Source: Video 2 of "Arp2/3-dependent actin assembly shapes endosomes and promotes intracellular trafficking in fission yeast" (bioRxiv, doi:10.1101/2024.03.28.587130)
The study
The authors use live super-resolution imaging, light-electron microscopy and a drug that blocks the Arp2/3 complex (which nucleates branched actin) to ask whether branched actin has any role at endosomes in Schizosaccharomyces pombe.

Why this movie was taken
It films actin and endosomes together in living for3Δ cells. These lack the formin For3 and so the long linear actin cables that normally cross the cytoplasm, making branched actin easier to see. No drug treatment is mentioned. Lifeact-mCherry labels F-actin; GFP-Syb1 labels a SNARE that cycles between the plasma membrane and early endosomes. Three panels show the same field: left, Lifeact-mCh (grey); middle, GFP-Syb1 (grey); right, merge with Lifeact magenta and Syb1 green. One cell is whole near the centre; others are cut by the panel edges. Airyscan line scanning, 0.7 s per frame, 66 frames; no clock is printed. Settings were chosen so that a strain with GFP-Syb1 alone gave no magenta signal. Scale bar 2 µm.

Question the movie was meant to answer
Where are F-actin structures relative to GFP-Syb1-labelled structures, and how do both behave over time?

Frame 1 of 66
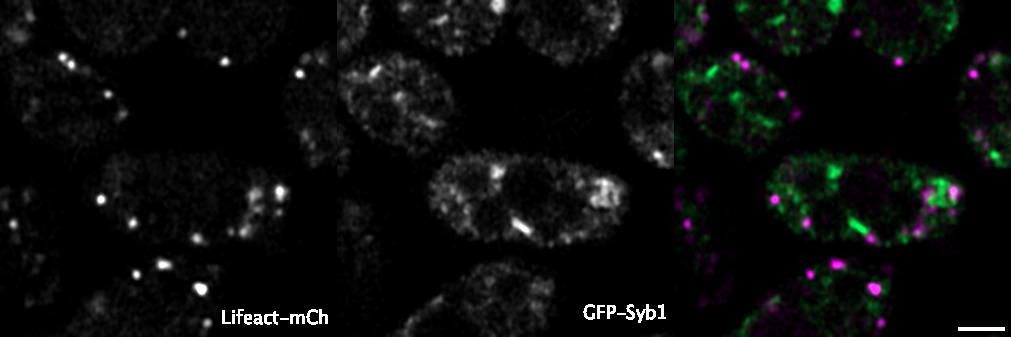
A fission yeast cell grows at its poles by secreting new membrane and wall material while recovering membrane by endocytosis. In other work, Arp2/3 builds branched actin into cortical patches that drive vesicle internalization against turgor, and these patches disassemble within tens of seconds. The SNARE Syb1 rides secretory vesicles to the plasma membrane, is retrieved, and returns through early endosomes/trans-Golgi compartments. Formin For3 normally supplies cables for long-range vesicle transport. These cells lack it, and no cables are visible here, so the remaining Lifeact signal is probably mostly branched actin. The movie asks whether that actin also associates with Syb1 compartments.

The whole cell is polarized at this moment: Syb1 compartments cluster at one pole, where F-actin is also concentrated, while only a few compact patches dot the rest of the cortex. Fainter, more diffuse actin borders the inner side of the polar cluster, away from the tip, which makes it a candidate for endosomal actin. Deeper in the cell, Syb1 fills a rod-like compartment, perhaps a cisterna seen edge-on, with an actin spot at its cortical end. Actin and Syb1 mostly adjoin rather than coincide. One optical section cannot separate attachment from chance proximity to an endocytic patch; whether they move together will be the test.

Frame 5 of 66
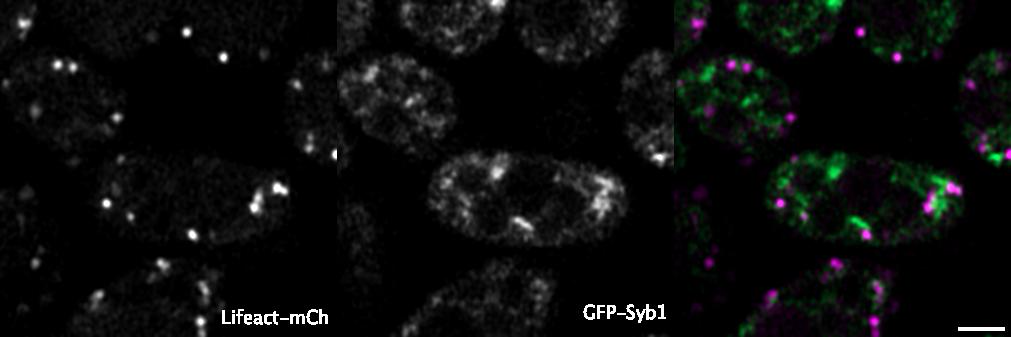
Over about 2.8 s, actin next to the Syb1 compartments stays close by while the membranes move. The rod-like compartment swings toward the cell's long axis, then back into a slanted, bent shape, while the actin spot stays near its cortical end. A slight gap opens and the spot dims midway, then contact returns. A tether could explain this, but so could a flexible membrane wobbling beside an endocytic patch; contact this brief cannot decide.

At the polar cluster, the diffuse actin on the inner border becomes a compact, bright structure within a second or two and stays against Syb1 membranes as they rearrange. Its position away from the tip cortex favours endosome-associated branched actin, although internalized patches gathering there would look similar.

Near the opposite pole, one cortical patch dims and shifts inward, consistent with late endocytosis: a coated vesicle moving in as its actin disassembles. Its neighbour stays bright while drifting about 0.3 µm inward, so patches turn over asynchronously.

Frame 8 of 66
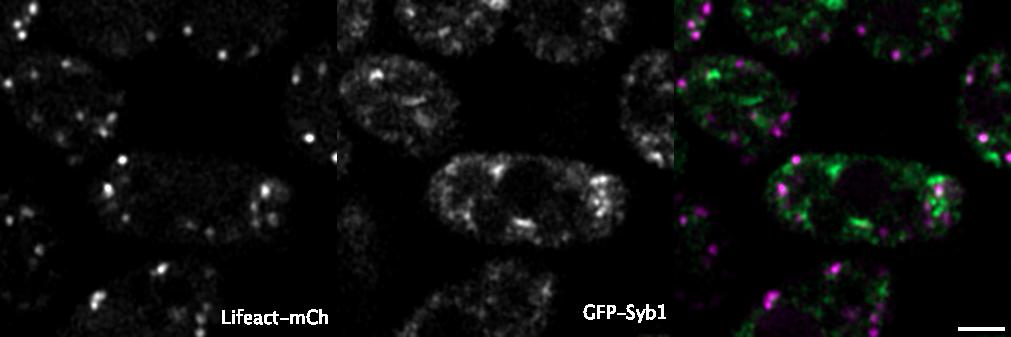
The actin beside the rod-like Syb1 compartment behaves like an endocytic patch moving in and losing its actin. It stays bright until about 0.7 s into this 2.1 s interval, then drops to less than half its brightness in the next 0.7 s as it steps onto the rod's cortical end, a shift of roughly 0.4 µm inward in all. By 2.1 s only a faint focus overlaps the Syb1 membrane, which persists and swings toward the cell's long axis. A vesicle shedding branched actin as it reaches an endosome would fit, but endosomal actin disassembling in place on a moving membrane would too; no fusion is resolved. A weaker, separate patch brightens on the nearby cortex.

At the Syb1-rich pole, the patch near the tip and the compact inner-border actin largely disperse, while one spot brightens among the rearranging Syb1 compartments and weaker actin remains around it. This could be local re-nucleation or incoming patches.

At the opposite pole, a faint cortical patch brightens within about 1.4 s, probably new Arp2/3-driven assembly. Nearby patches change too quickly to follow individually, so neighbouring sites remain out of phase.

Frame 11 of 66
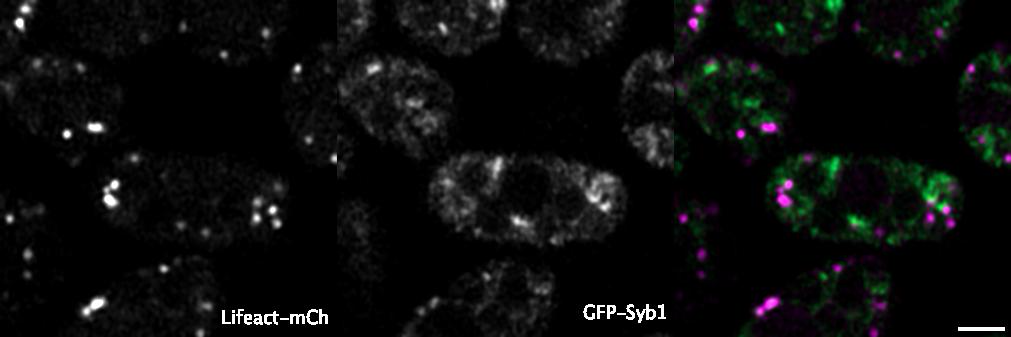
Branched actin is assembling in rapid local bursts while Syb1 membranes persist and change shape. At the less Syb1-rich pole, patches beside the tip go from one bright spot to a tight group of three in 2.1 s, brightening most in the last 1.4 s. Meanwhile the shoulder patch slips roughly 0.5 µm along the flank, then fades, probably disassembling its coat. A neighbouring cell shows similar growth: two weak patches brighten and converge into one structure against Syb1 membrane. New Arp2/3 nucleation is likely, though patches drifting into focus could add signal.

At the Syb1-rich pole, the spot within the cluster moves inward, and actin resolves into about four compact foci along its inner side and flank as Syb1 becomes a curved, tubule-like structure. Actin could be shaping this membrane, or endocytic patches could be gathering there.

The rod persists with only a weak, flickering actin focus over it, the last trace of the earlier patch or a new faint one. A second elongated compartment on the opposite side of the cell persists with no detectable actin beside it, so short-term persistence does not require a continuous actin coat.

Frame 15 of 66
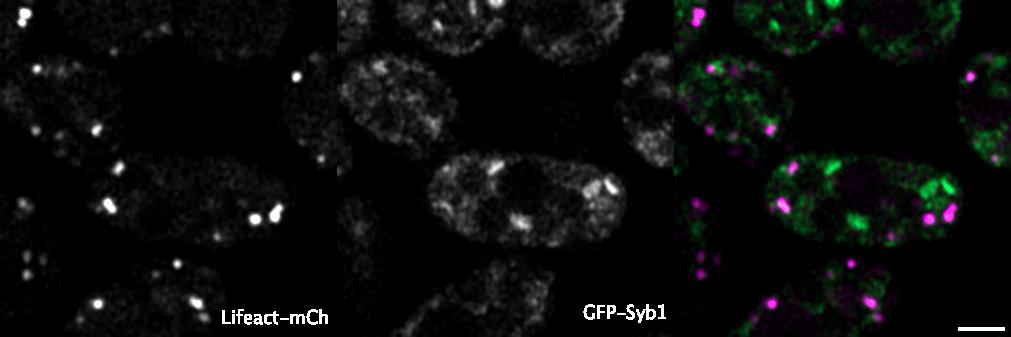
Actin at the Syb1-rich pole gathers from scattered foci into fewer, brighter structures as the membranes become more compact. The focus overlapping Syb1 fades within about 0.7 s. By 1.4 s the inner-flank focus briefly carries a faint streak along the cluster's inner edge, then brightens into a compact spot. This fits filaments extending along an endosomal membrane, or simply one patch moving past another. By 2.8 s the two tip-side patches nearly merge, while the curved Syb1 tubule has become two short, separate compartments lying mostly beside the actin. Actin may have helped remodel or split the tubule, but rotation in the optical section could look the same.

At the opposite pole, the trio loses its upper patch between 0.7 and 1.4 s, just as a focus appears about 0.5 µm farther along the flank and then strengthens; either the patch slid there or a new endocytic site assembled. The older shoulder patch slides about 0.7 µm toward this focus and joins it.

The rod and the other elongated compartment still lack bright actin, yet both shorten and thicken, so Syb1 membranes can change shape without a bright actin partner.

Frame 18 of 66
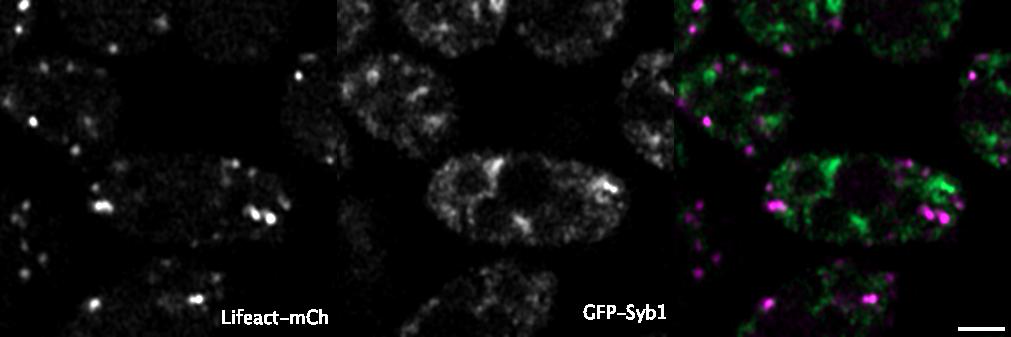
Actin patches at several sites are shedding F-actin while Syb1 membranes beside them persist, as expected if coated vesicles lose branched actin near endosomes. In the neighbouring cell, one actin focus overlaps a Syb1 compartment at 0.7 s, then lies against its edge and fades as the membrane becomes compact. A second bright patch stays next to Syb1 until 1.4 s, then disappears, leaving only weak, diffuse actin there. Delivery is one explanation; endosomal actin disassembling in place is another, and no fusion is resolved.

In the whole cell, the shoulder patch slides along the flank and is nearly gone by 2.1 s. At the Syb1-rich pole, the tip-side patch moves inward to meet the inner patch, and weak patches strengthen on the opposite flank, probably new endocytic sites.

The two Syb1 compartments at that pole look connected again, so the apparent split was more likely rotation or focus than scission. The rod lengthens again without bright actin, so its shape change is reversible.

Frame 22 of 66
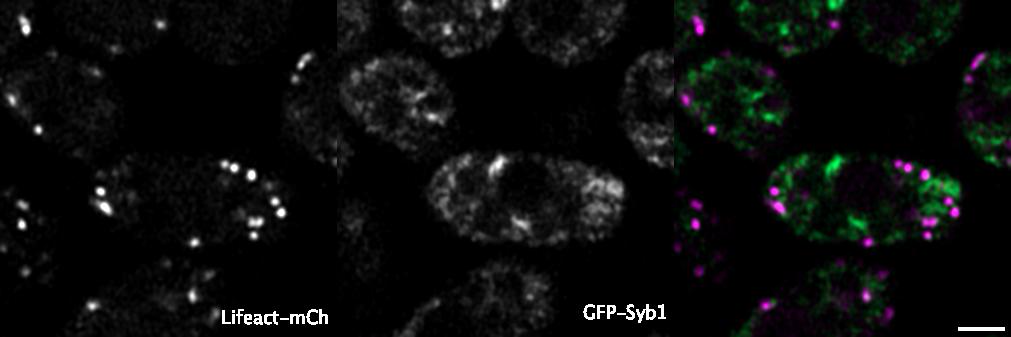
A wave of new endocytic actin assembly dominates this interval, mostly at the Syb1-rich pole. The weak flank patches noted earlier become a row of three bright ones, two brighten beside the tip, and another forms on the cell's long side. They brighten over 1–3 s with little movement, as expected while Arp2/3 builds actin on a still-attached membrane pit. This supports reading them as new endocytic sites. The long-side patch rises from barely detectable to bright at the cortex next to the rod, within about 0.2 µm of the site used by the patch that lost its actin there before. A clear gap still separates it from the rod, so this looks like renewed endocytosis at a favoured site rather than endosomal actin.

Older actin rearranges meanwhile: the inward member of the bright inner pair dims by about a third over 1.4 s, trails a short streak, then closes up against its partner. Faint actin inside the flank row weakens. Either could be endosomal actin or uncoating vesicles.

Syb1 there stretches into a straight tubule over 1 µm long, then within 0.7 s gives way to a diffuse meshwork. Actin flanks it without coating its length. Fragmentation or tilting out of focus could explain the loss.

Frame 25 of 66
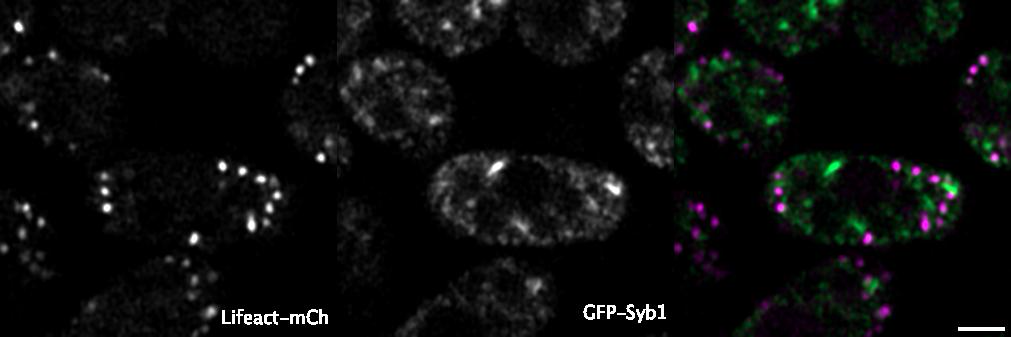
At the Syb1-rich pole, endosomal membrane condenses inside a shell of cortical actin. The diffuse meshwork shows elongated elements again within 0.7 s, so tilt or focus explains its earlier appearance better than lasting fragmentation. By 2.1 s a compact, bright Syb1 compartment lies near the tip with actin patches against its edge, while Syb1 elsewhere at that pole thins out. Actin could be confining or pulling this membrane, or the crowded endocytic zone could simply make contact likely.

The bright inner actin fades as a nearby lower-flank patch brightens and elongates inward. The upper-flank trio persists but spaces out, and a third patch assembles at the opposite pole from 1.4 s.

The long-side patch now elongates inward as the rod reaches toward it, nearly touching, so an endocytic patch may be about to meet this compartment a second time. In the cell below, a bright actin focus overlapping Syb1 gives way to weaker foci flanking a compact membrane, fitting endosomal actin or uncoating vesicles.

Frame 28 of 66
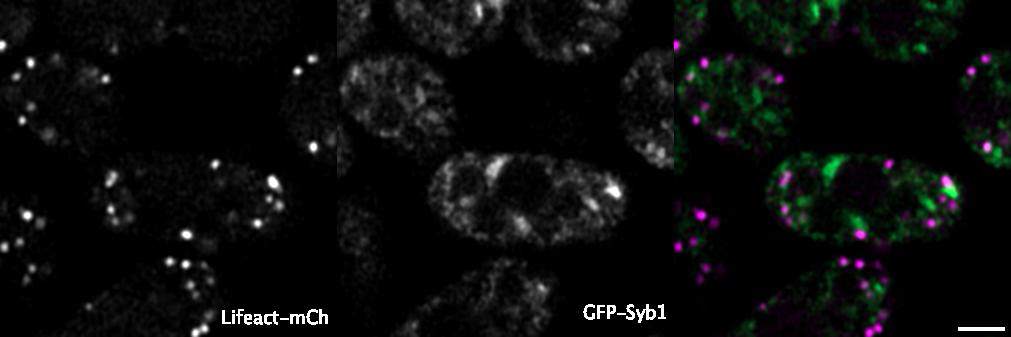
The endocytic wave is now resolving at the Syb1-rich pole. Two of the three upper-flank patches fade within 1.4 s, probably by losing branched actin, although the one nearer the tip could have merged into its neighbour. The third survives but slips about 0.4 µm away from the pole. At the tip, a weak patch grows into a bright, elongated structure on the cortical side of the compact Syb1 compartment, which persists. That side fits endocytic assembly better than endosomal actin. Faint actin lingers deeper in the pole, but about 1 µm from the re-emerging elongated Syb1 membrane, so it is only a weak endosomal candidate.

The long-side patch stays bright, rounds up and shifts roughly 0.4 µm until its edge lies against the rod's cortical end. This strengthens the case for contact, but no transfer is resolved. The second elongated compartment, across the cell, broadens and stretches inward without bright actin.

At the opposite pole, two patches converge while the third dims, and weak inner actin overlaps Syb1. In the cell below, two stationary cortical patches brighten steadily, as expected for new Arp2/3 assembly.

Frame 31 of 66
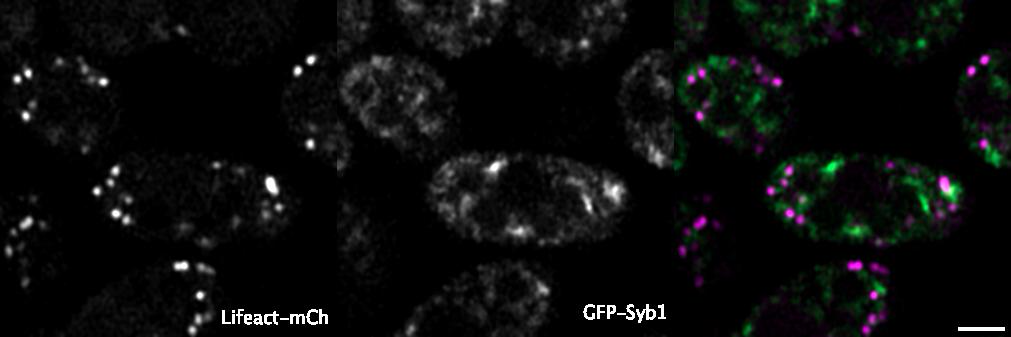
The rod gives the clearest sequence so far of an endocytic patch meeting an endosome. The long-side patch dims slightly and moves about 0.25 µm farther inward while the rod shortens toward the cortex. They press together at 0.7 s and overlap at 1.4 s; by 2.1 s the actin has collapsed to a faint smear, leaving Syb1 membrane flattened along the cell side. An earlier patch ended the same way on this compartment, which makes chance focus loss less likely. A vesicle losing its branched actin on reaching an early endosome would explain this order, although fusion itself is unresolved.

At the Syb1-rich pole, a lower-flank patch touches the end of an elongated Syb1 membrane, separates, then abruptly fades; the membrane lengthens into a curved tubule without an actin coat. The bright tip patch persists.

The opposite pole starts a new burst, with patches brightening at the tip and lower shoulder within 1.4 s. A weaker inner focus there goes from beside Syb1 to overlapping it, a candidate for either endosomal actin or an arriving vesicle.

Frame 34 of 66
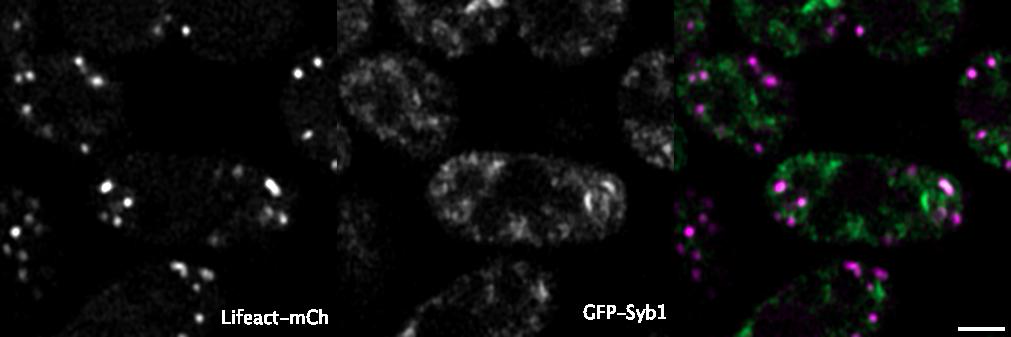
Syb1 membrane at the Syb1-rich pole reorganizes around a weak actin zone. By 1.4 s its elongated tubule has become shorter pieces; by 2.1 s a straight element and a curved one lie roughly parallel, with diffuse actin and a brightening focus at their base. This makes it a good endosomal actin candidate, though incoming patches losing their coats could look similar. The bright tip patch persists on the cortical side, as expected of an endocytic patch.

At the opposite pole, a bright lower-shoulder patch appears to move about 0.7 µm inward over 2.1 s and to take over the place of the weak inner focus beside Syb1, as an internalizing vesicle would; the weak focus re-brightening as the patch fades is the alternative. Two tip-side patches stay separate until they become one brighter structure in the last 0.7 s, where convergence fits better than sudden new assembly.

The rod and the second lateral Syb1 compartment both lose definition, most sharply at the end; dispersal and focus drift are both possible. In the upper neighbouring cell, a flank patch brightens, then fades into a smear over Syb1 within 2.1 s, too brief for a full endocytic cycle, so it probably crossed the focal plane or uncoated. A Syb1 rod there brightens and dims without detectable actin.

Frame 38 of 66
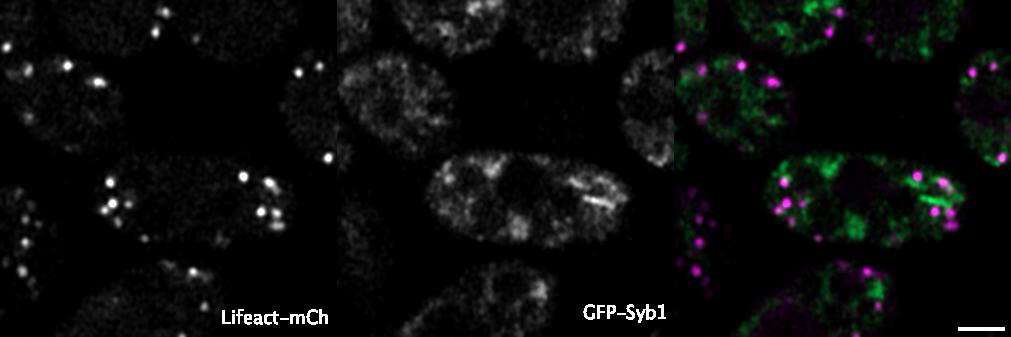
The Syb1-rich pole rebuilds its endosomal membrane while branched actin concentrates at its edges. Syb1 goes from parallel elements to a broad mass by 1.4 s, then within 0.7 s to two elongated elements. The longer one becomes a straight tubule about 1.4 µm long, pointing toward the tip. The diffuse actin at the base gathers by 2.1 s into a bright focus against the tubule's flank. Actin beside but not along the membrane suggests local attachment or force, though an endocytic patch sharpening into focus would look alike. An upper-flank patch brightens over about 1.4 s, then shifts slightly with the shorter element beneath it, strengthening the case for contact. The old tip patch weakens and breaks up, probably disassembling.

Both lateral compartments sharpen, one briefly into a bar, then spread again without bright actin, so their earlier fading was mostly tilt or focus, not dispersal.

In the cell below, one flank patch slides about 0.4 µm to the edge of Syb1 membrane as its partner fades.

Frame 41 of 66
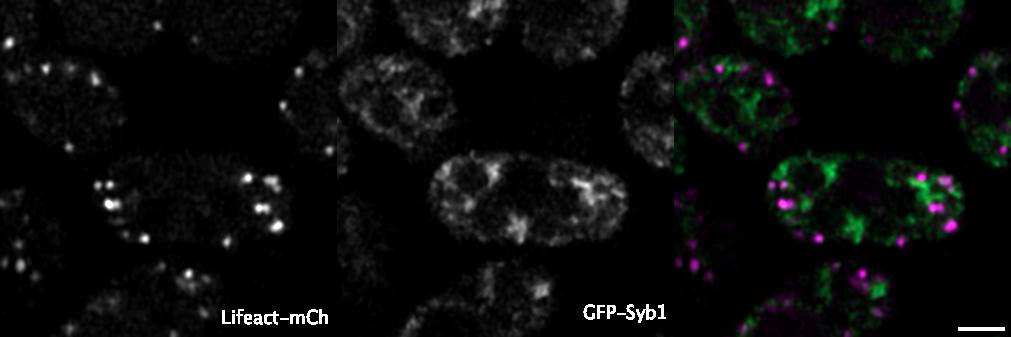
Syb1 membrane at the Syb1-rich pole folds up between two nearly stationary actin sites. Within 0.7 s the straight tubule shortens from about 1.4 to 0.8 µm and tilts, so the focus that lay against its flank now touches its end. By 2.1 s the tubule and the shorter element form one thick, branched mass, with the upper-flank patch at one end and the basal focus at the other. Contact surviving this reorientation strengthens the case for attachment, and the actin may anchor or push the membrane. Steady patches beside a mobile, rotating endosome remain possible.

Two patches on the cell's lower side brighten in place, as expected for new Arp2/3 assembly. At the opposite pole, two patches merge, then partly separate, while the inner focus vanishes within 0.7 s. Weak Syb1 remains there, so actin disassembly or uncoating fits, as does focus loss.

Both lateral compartments persist and change outline without bright actin, so contact with actin is selective or intermittent.

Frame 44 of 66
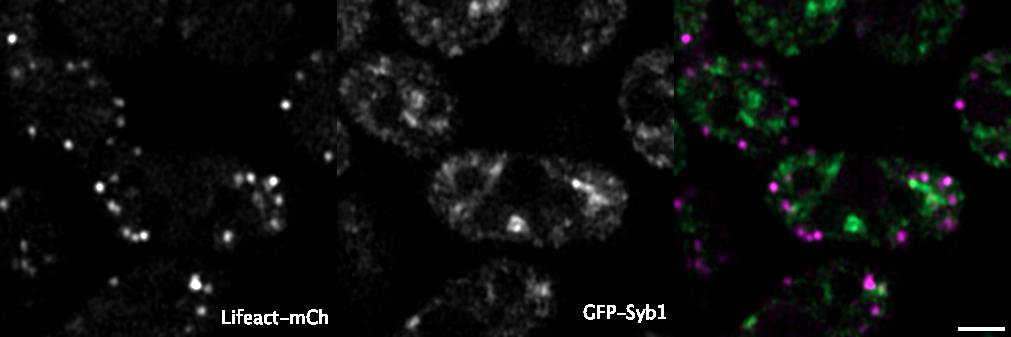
The two actin contacts at the Syb1-rich pole now behave differently. The upper-flank patch stays against the membrane's inner end as the branched mass shrinks to a short bar by 1.4 s, then extends again toward the tip. At 2.1 s actin there resolves into two foci, the weaker beside the membrane end, so the patch split or a new one assembled. The basal focus stays in place but loses most of its brightness over 2.1 s, ending as weak actin over Syb1, while the neighbouring tip-side patch that had come up against it moves about 0.5 µm back toward the tip. My attachment reading was too strong for that site: the fading focus could be endosomal actin disassembling or a vesicle uncoating, and the retreating patch looks like a separate one that only passed close.

At the opposite pole's lower shoulder, weak actin strengthens into a row of three, probably new endocytic assembly. In the cell below, several foci converge into one bright structure against Syb1 within the last 0.7 s, while weaker actin overlaps that membrane. The rod compacts and a neighbour's Syb1 briefly forms a thin rod, both without bright actin.

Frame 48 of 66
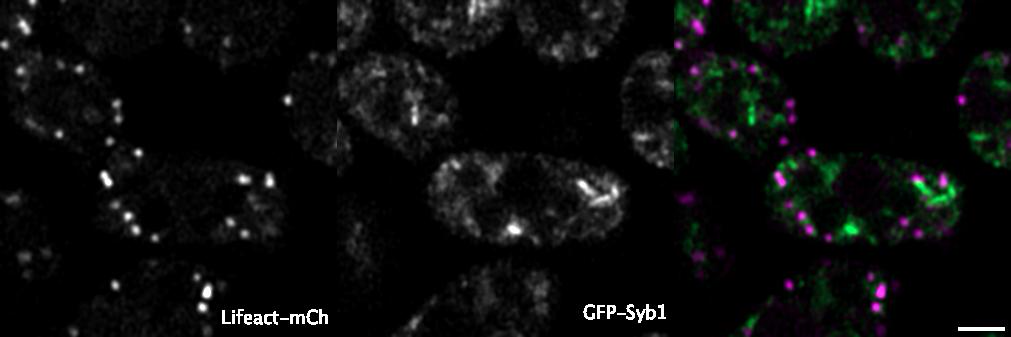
Actin over the Syb1 membrane at the Syb1-rich pole disperses as that membrane resolves into crisp tubules. A row of weak tip-side foci fades to a haze over 2.8 s, while Syb1 goes from a bar and broad mass to two linked, angled elements in the last 1.4 s. Loss of endosomal actin might release the tubules; uncoating vesicles, or rotation of the membrane into the focal plane, could look the same. The upper-flank foci draw back into one bright patch, still at the membrane's inner end, strengthening the case for attachment there.

The lower-side patch moves about 0.5 µm inward, dimming for about 2 s, while another appears nearer the cortex: a probable internalization followed by new assembly.

At the opposite pole, one weak tip patch and one shoulder patch brighten nearly in place, fitting Arp2/3 assembly. In the cell below, the converged actin separates within 0.7 s, so that merger was transient crowding. The lower lateral compartment compacts, still without bright actin.

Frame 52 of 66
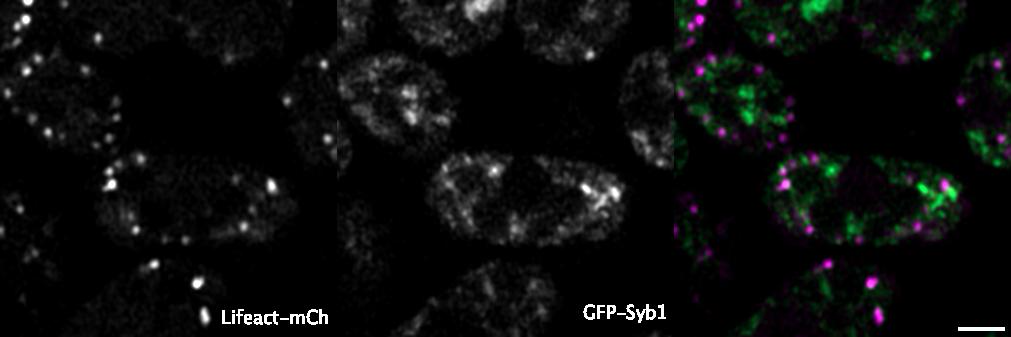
The longest actin–endosome contact at the Syb1-rich pole ends because its actin is lost while the membrane stays. The upper-flank patch, beside this Syb1 membrane for about 7 s, collapses into a weak smear within 0.7 s and is almost gone by 2.1 s. The Syb1 element persists as a short bar and separates from its branched, tip-side partner. My attachment reading there should be limited to a transient contact, consistent with an endocytic vesicle uncoating beside an endosome, or with endosomal actin disassembling; focus loss is less likely since the membrane stays sharp.

On the lower side, the inward-moving patch vanishes within 0.7 s while its cortical neighbour brightens, then dims by the end, supporting internalization followed by replacement.

At the opposite pole, the lower-shoulder row shrinks to one patch by 1.4 s as weak foci strengthen into an upper-shoulder row, so Arp2/3 assembly probably shifts between cortical sites. In the cell below, a faint tip patch brightens almost in place over 2.8 s, as expected for assembly. The lower lateral Syb1 compartment spreads and dims.

